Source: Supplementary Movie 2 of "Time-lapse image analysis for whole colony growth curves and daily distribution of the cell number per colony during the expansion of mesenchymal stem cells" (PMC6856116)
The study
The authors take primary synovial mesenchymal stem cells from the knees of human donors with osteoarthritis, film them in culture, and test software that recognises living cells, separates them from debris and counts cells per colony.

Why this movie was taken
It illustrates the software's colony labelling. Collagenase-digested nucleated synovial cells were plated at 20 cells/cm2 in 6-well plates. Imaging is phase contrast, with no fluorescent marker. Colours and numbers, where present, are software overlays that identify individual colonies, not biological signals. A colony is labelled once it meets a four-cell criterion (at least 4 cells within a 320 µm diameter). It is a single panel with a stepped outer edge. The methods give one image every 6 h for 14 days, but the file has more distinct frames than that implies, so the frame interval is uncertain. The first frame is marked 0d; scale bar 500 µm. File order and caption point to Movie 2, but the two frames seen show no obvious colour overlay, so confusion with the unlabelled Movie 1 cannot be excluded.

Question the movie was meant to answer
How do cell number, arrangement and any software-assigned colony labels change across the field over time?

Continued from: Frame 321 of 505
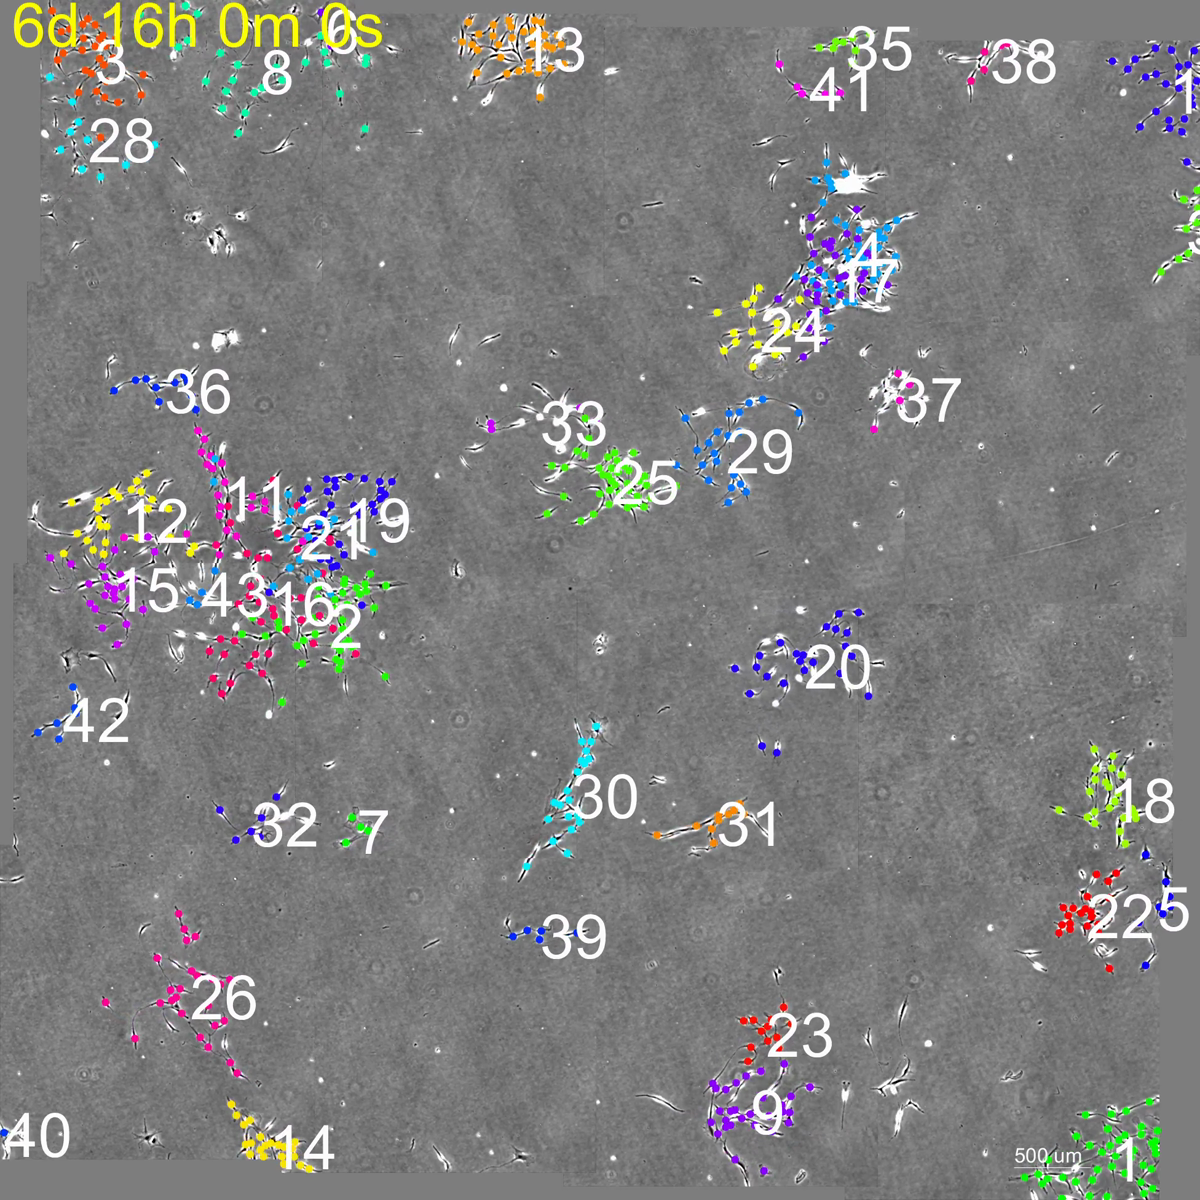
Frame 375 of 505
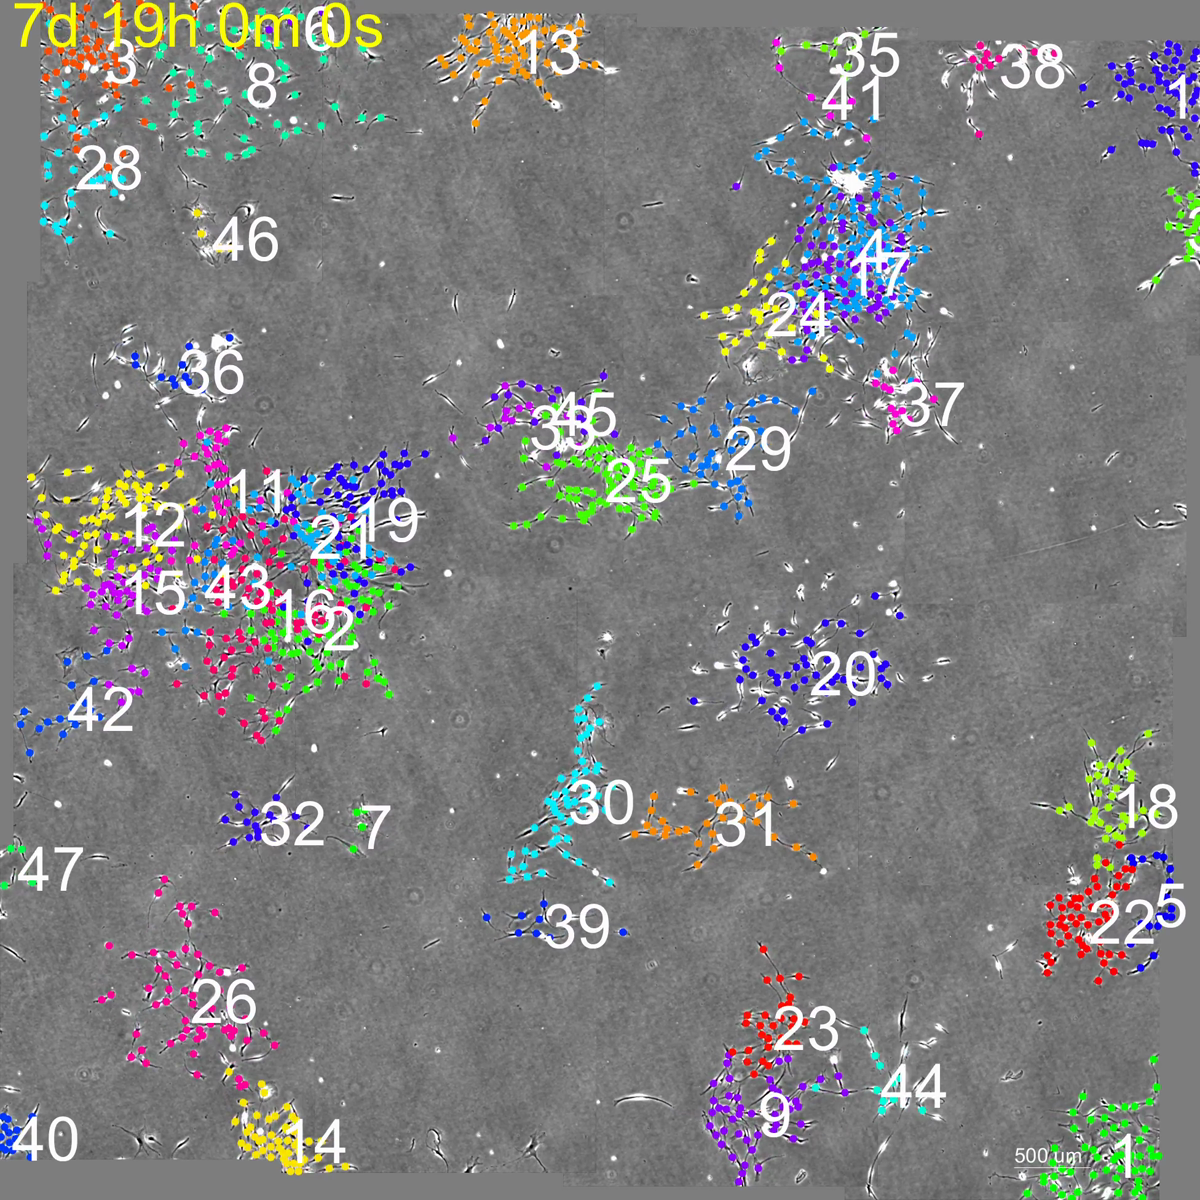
The stromal cells are now filling in and widening existing colonies much more than founding new ones. Only four labels are added in 27 h, three of them within the first 4.5 h, while most colonies grow. Colony 20 goes from about twenty marked cells to around 45, with more unmarked short, bright cells at its rim, so the earlier doubling time of about 20 h still holds. Some of those rim cells may be rounded for division, but loosely attached cells would look similar.

Colony 31 begins as a narrow stream and fans out from about 7d 1h as its daughters crawl apart. Colony 30 keeps its aligned axis, probably because its neighbours still guide one another. Colonies 7, 39 and 46 stay at a handful of cells, so a growth difference of roughly tenfold persists between groups, which points to slow cycling, arrest or cell loss.

Expanding fronts now meet: 22 reaches 18, 26 reaches 14, and 25, 29 and 33/45 nearly join. The left network grows denser without visible growth arrest.

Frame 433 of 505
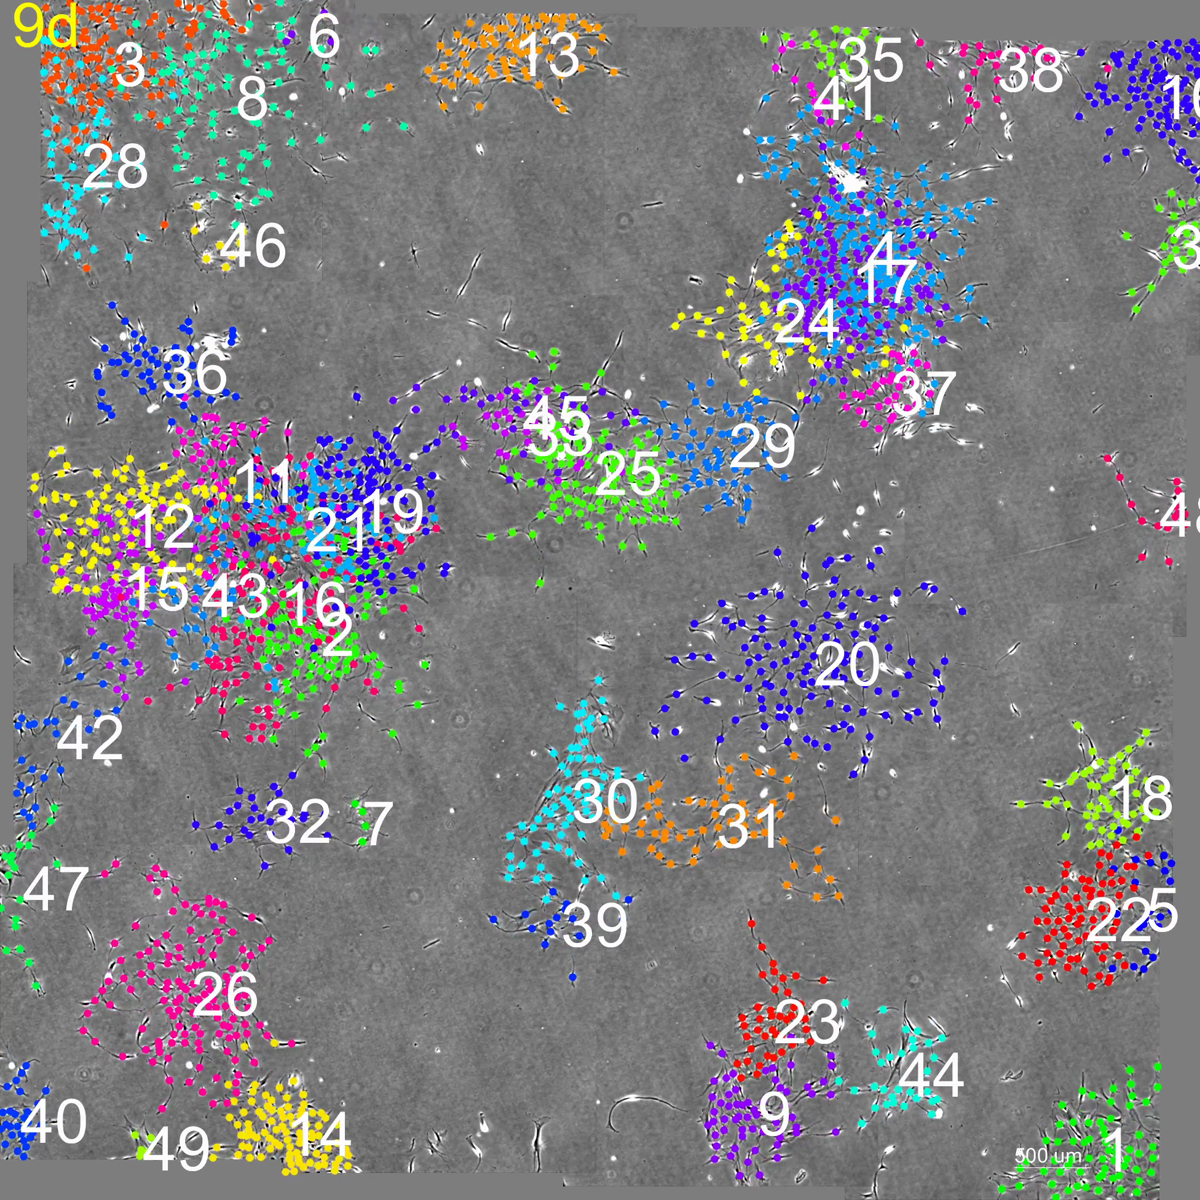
The stromal cells are still multiplying, but the field as a whole is beginning to slow. Marked cells rise from about 1,500 to 2,500 in 29 h, a doubling time near 38 h against about 24 h in the interval before, although missed cells in crowded areas could exaggerate this. Colony 20 goes from about 47 marked cells to around 115 while its area roughly triples, from 0.7 to 2.2 mm². Spacing therefore stays constant or loosens slightly: its cells probably crawl outward at least as fast as they divide. Some of the gain is rim cells that were previously unmarked, so true doubling there is slower than the markers imply, probably nearer 30 h. Colony 29 instead fills in within much the same footprint, hemmed by colony 25 and the growing 4/17/24 mass; crowding or lower motility could explain this.

Colony 31 now meets 30, and 37 presses into the 4/17/24 mass, so spatial groups increasingly stop representing clones. Labels 48 and 49 mark small groups where spindles were already present, suggesting slow founders more than new attachment.

Colony 7 remains at a handful, but 39 has grown to roughly a dozen, so my grouping of it with stalled colonies was premature; slow cycling or later detection fits better than arrest.

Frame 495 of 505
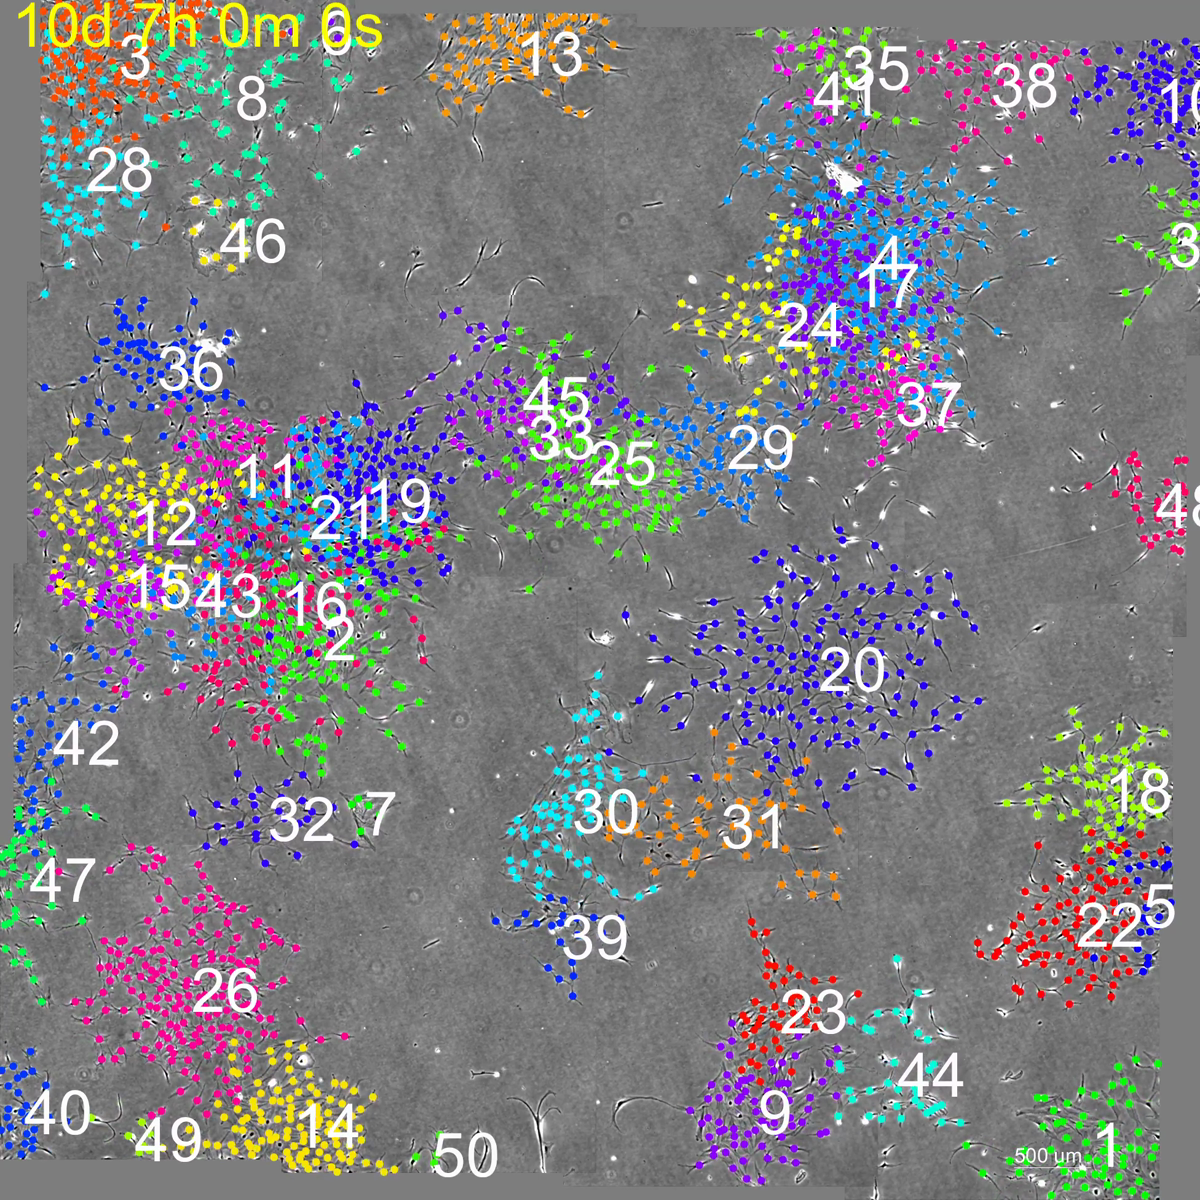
The stromal cells are still dividing, but growth has slowed across much of the field. Marked cells rise only from about 2,500 to 2,900 in 31 h, and nearly all of that gain comes before about 9d 22h, although cells missed in dense areas could mimic part of the plateau. Colony 20 gains roughly half as many marked cells again, from about 115 to 160, where its early 20-odd-hour doubling would have given nearly threefold. Its outline widens in step, from about 2.2 to 3.2 mm², and its cells keep nearly the same spacing, so it slows without packing tightly. Colonies 29, 30 and 31 change little in number. Crowding could lengthen the cell cycle in the dense masses, but it explains the open colony 20 less well; local depletion of growth factors, ageing of the clone or cell loss remain possible.

Group 48 roughly doubles and 38 grows by about half, which argues against medium exhausted across the whole dish, though both lie at the field edge and may gain cells from outside.

Colony 14 spreads upward into 26, and 20 reaches the 30/31 group, so clonal boundaries keep fading. Colony 7 remains a handful and 39 stays near a dozen, so slow cycling or renewed arrest is possible. The only added label, 50, appears by 9d 12.5h beside colony 14, perhaps seeded by its migrants.

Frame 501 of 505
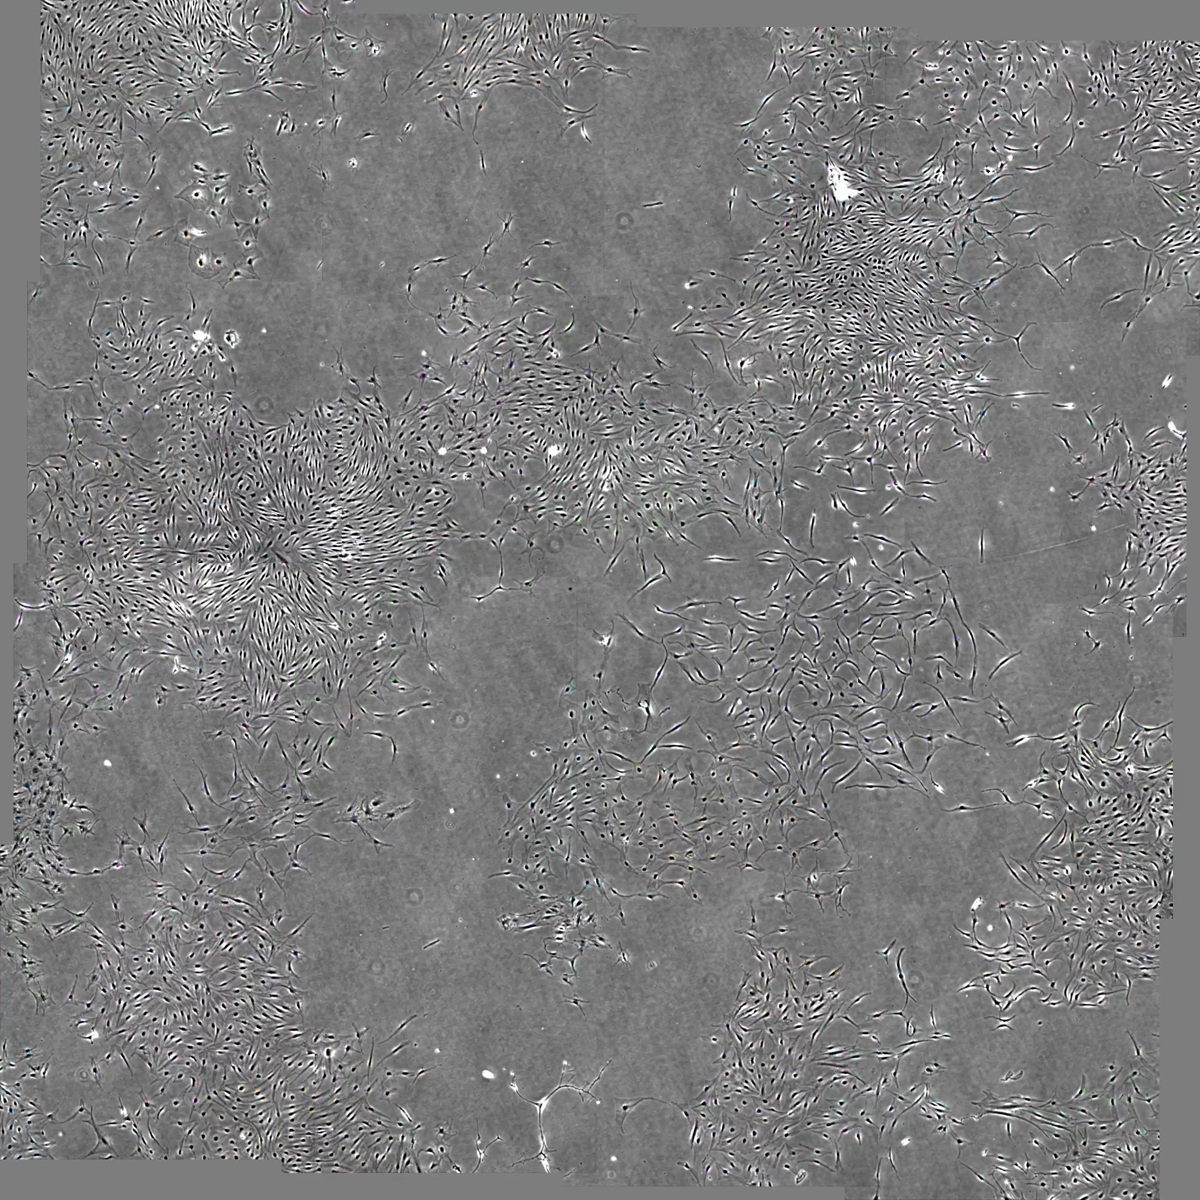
The stromal cells have built a partly continuous sheet while keeping differences between colonies. With the markers gone after 10d 9h, the left network appears as dense, locally parallel spindles, some radiating from a dark centre near 16, 21 and 43. In other spindle-cell cultures, crowding and contact guidance create such ordered domains and defects, with no attractant needed. The 4/17 mass is also packed and swirled, whereas colony 20 keeps long, slender, widely spaced cells, which fits lower crowding or inherited clonal differences.

The visible growth is concentrated between the frames marked 7h and 7.5h, when almost every cell changes place at once: colony 14 widens toward 50, marked cells in group 48 rise from about 27 to 64, and 51 and 52 appear beside it, probably as satellites or newly detected edge cells. Fixed debris and scratches stay exactly where they were, so the field has not shifted. In earlier frames, cell positions needed roughly 20-30 h to change this much, and group 48 at its previous pace would need more than a day to grow this far. About a day or more of growth is therefore probably missing here although the clock advances only 30 min. Little changes afterwards. The lost markers say nothing about cell survival.

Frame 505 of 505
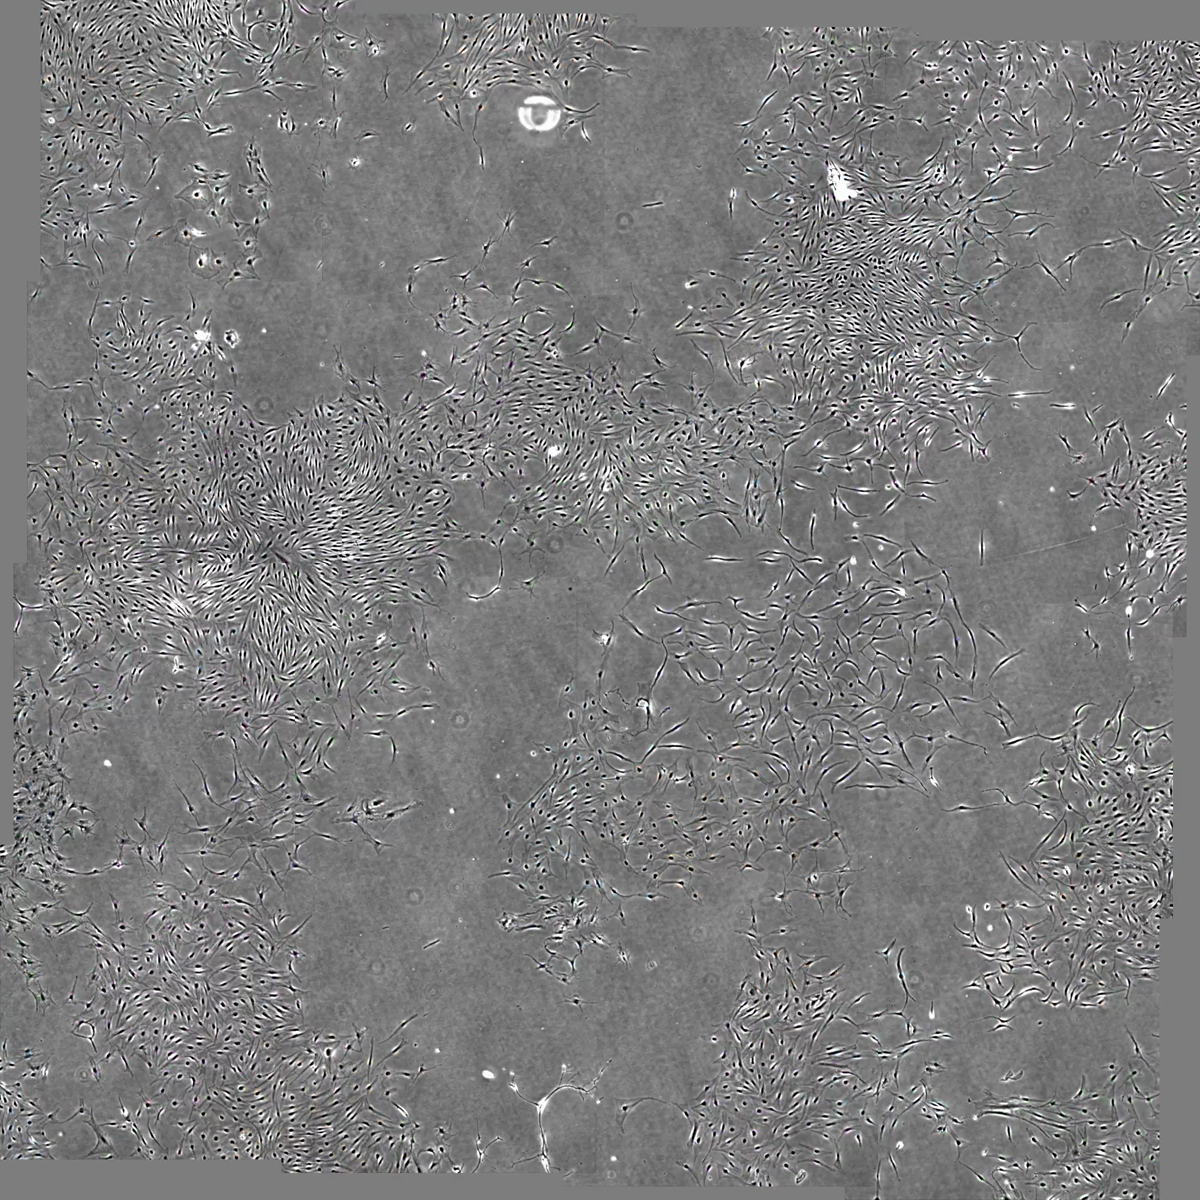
The stromal cells keep their colony pattern to the end, but some are still dividing. Between the left network and colonies 25 and 45, two rounded, bright cells elongate and then flatten into thin, darker cells over the last two hours. In the right-edge colony beside 22, a spindle rounds up and about an hour later shows two dark nuclei side by side, which is the clearest division here. Two or three more cells round up in and just below group 48, and one is already lengthening. Mitotic rounding followed by respreading explains these changes better than detachment, so the dense regions and the edge colonies have not stopped cycling.

The aligned domains, the dark centre of the left network and the cell-free gaps barely move. The unlabelled movie of this same field carries a clock that runs from 10d 10h to 10d 12h over these frames, so such slow change is expected and supports the view that the earlier 7h-7.5h step hid many hours. The large ring appearing at the top is too abrupt to be a colony and is probably a floating object. The culture ends partly merged rather than confluent, with space still open for growth.

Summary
Synovial stromal cells build colonies by attaching, polarising, dividing and crawling apart. At 0d the dish holds compact bodies, most probably debris or non-adherent cells, since many later vanish. Very few cells spread within the first day or so. The first divisions come at about 2d 6h-9h, when two founders round up and split, and founders that divide twice form end-to-end chains of four by 4d, with roughly 18-23 h between divisions. The daughters then disperse into loose colonies. Between 5d 8h and 9d, colony 20 grows from about nine bodies to around 130, an average doubling time of 20-odd hours if few cells immigrate. Across the field, marked cells double in about 18 h at first, then 24 h, then 38 h, and gain only about a sixth between 9d and 10d 7h, though missed cells in dense areas may exaggerate the slowing. Colony 20 slows while its outline still widens and its spacing stays constant, so crowding alone is not a full explanation. Neighbouring colonies merge, and dense regions develop locally parallel spindles. Between the frames marked 10d 7h and 10d 7.5h, about a day or more of growth is probably missing. The final frames show a partly continuous sheet with cell-free gaps, in which some cells still round up and divide.

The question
The movie answers partly. Cell number rises strongly: marked cells go from about 200 at 5d 8h to 700 at 6d 16h, 1,500 at 7d 19h, 2,500 at 9d and 2,900 at 10d 7h. Arrangement changes from scattered bodies (frame 1) to short chains (193), separate and overlapping colonies (321), then large merging ones (495). Label numbers go from none to 2 at 4d, 29 at 5d 8h, 43 at 6d 16h and 50 at 10d 7h, with 52 just after the jump. New labels therefore come mostly before 6d 16h; later growth mainly enlarges existing groups. Labels are not reliable clone counts: they lag visible groups, 37 replaced 27, and the left network's labels interpenetrate. Colony 25 stands where several bodies already lay together at 0d, so even a compact colony need not have one founder. Absolute cell number stays unclear because some cells are unmarked, and frame 505 has neither markers nor labels.

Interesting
1. Colony 7 arises from a spindle and an adjoining round cell, reaches about four marked cells by 4d 12h and shows almost no net gain by 10d 7h, while others grow many-fold. Its cells become broad and ruffled. Senescence would fit, and preparations from osteoarthritic knees are reported to contain many senescent cells (PMC9166575), but slow cycling or balanced cell loss is also possible. I am fairly sure of the difference, not the cause. Single-cell tracking, EdU incorporation and senescence-associated β-galactosidase staining would separate these.

2. Late colonies differ in packing: 4/17 is dense and swirled, while 20 keeps slender, widely spaced cells. Inherited motility or adhesion could contribute, but density and founder number also differ. I am moderately confident of the contrast. Replating barcoded clones at matched density, with motility tracking and N-cadherin staining, would test inheritance.

3. Cells leave the bright aggregate above colony 4 from about 3d 7h, yet most of the first cells labelled 4 descend from a separate round cell below it, so that dense colony has mixed origins. A second aggregate at upper left also opens into spread cells but stays small as colony 46. Outgrowth is seen; whether tissue fragments release growth factors that help neighbours is a guess. Filtering out aggregates, barcoding founders and adding aggregate-conditioned medium would distinguish these.

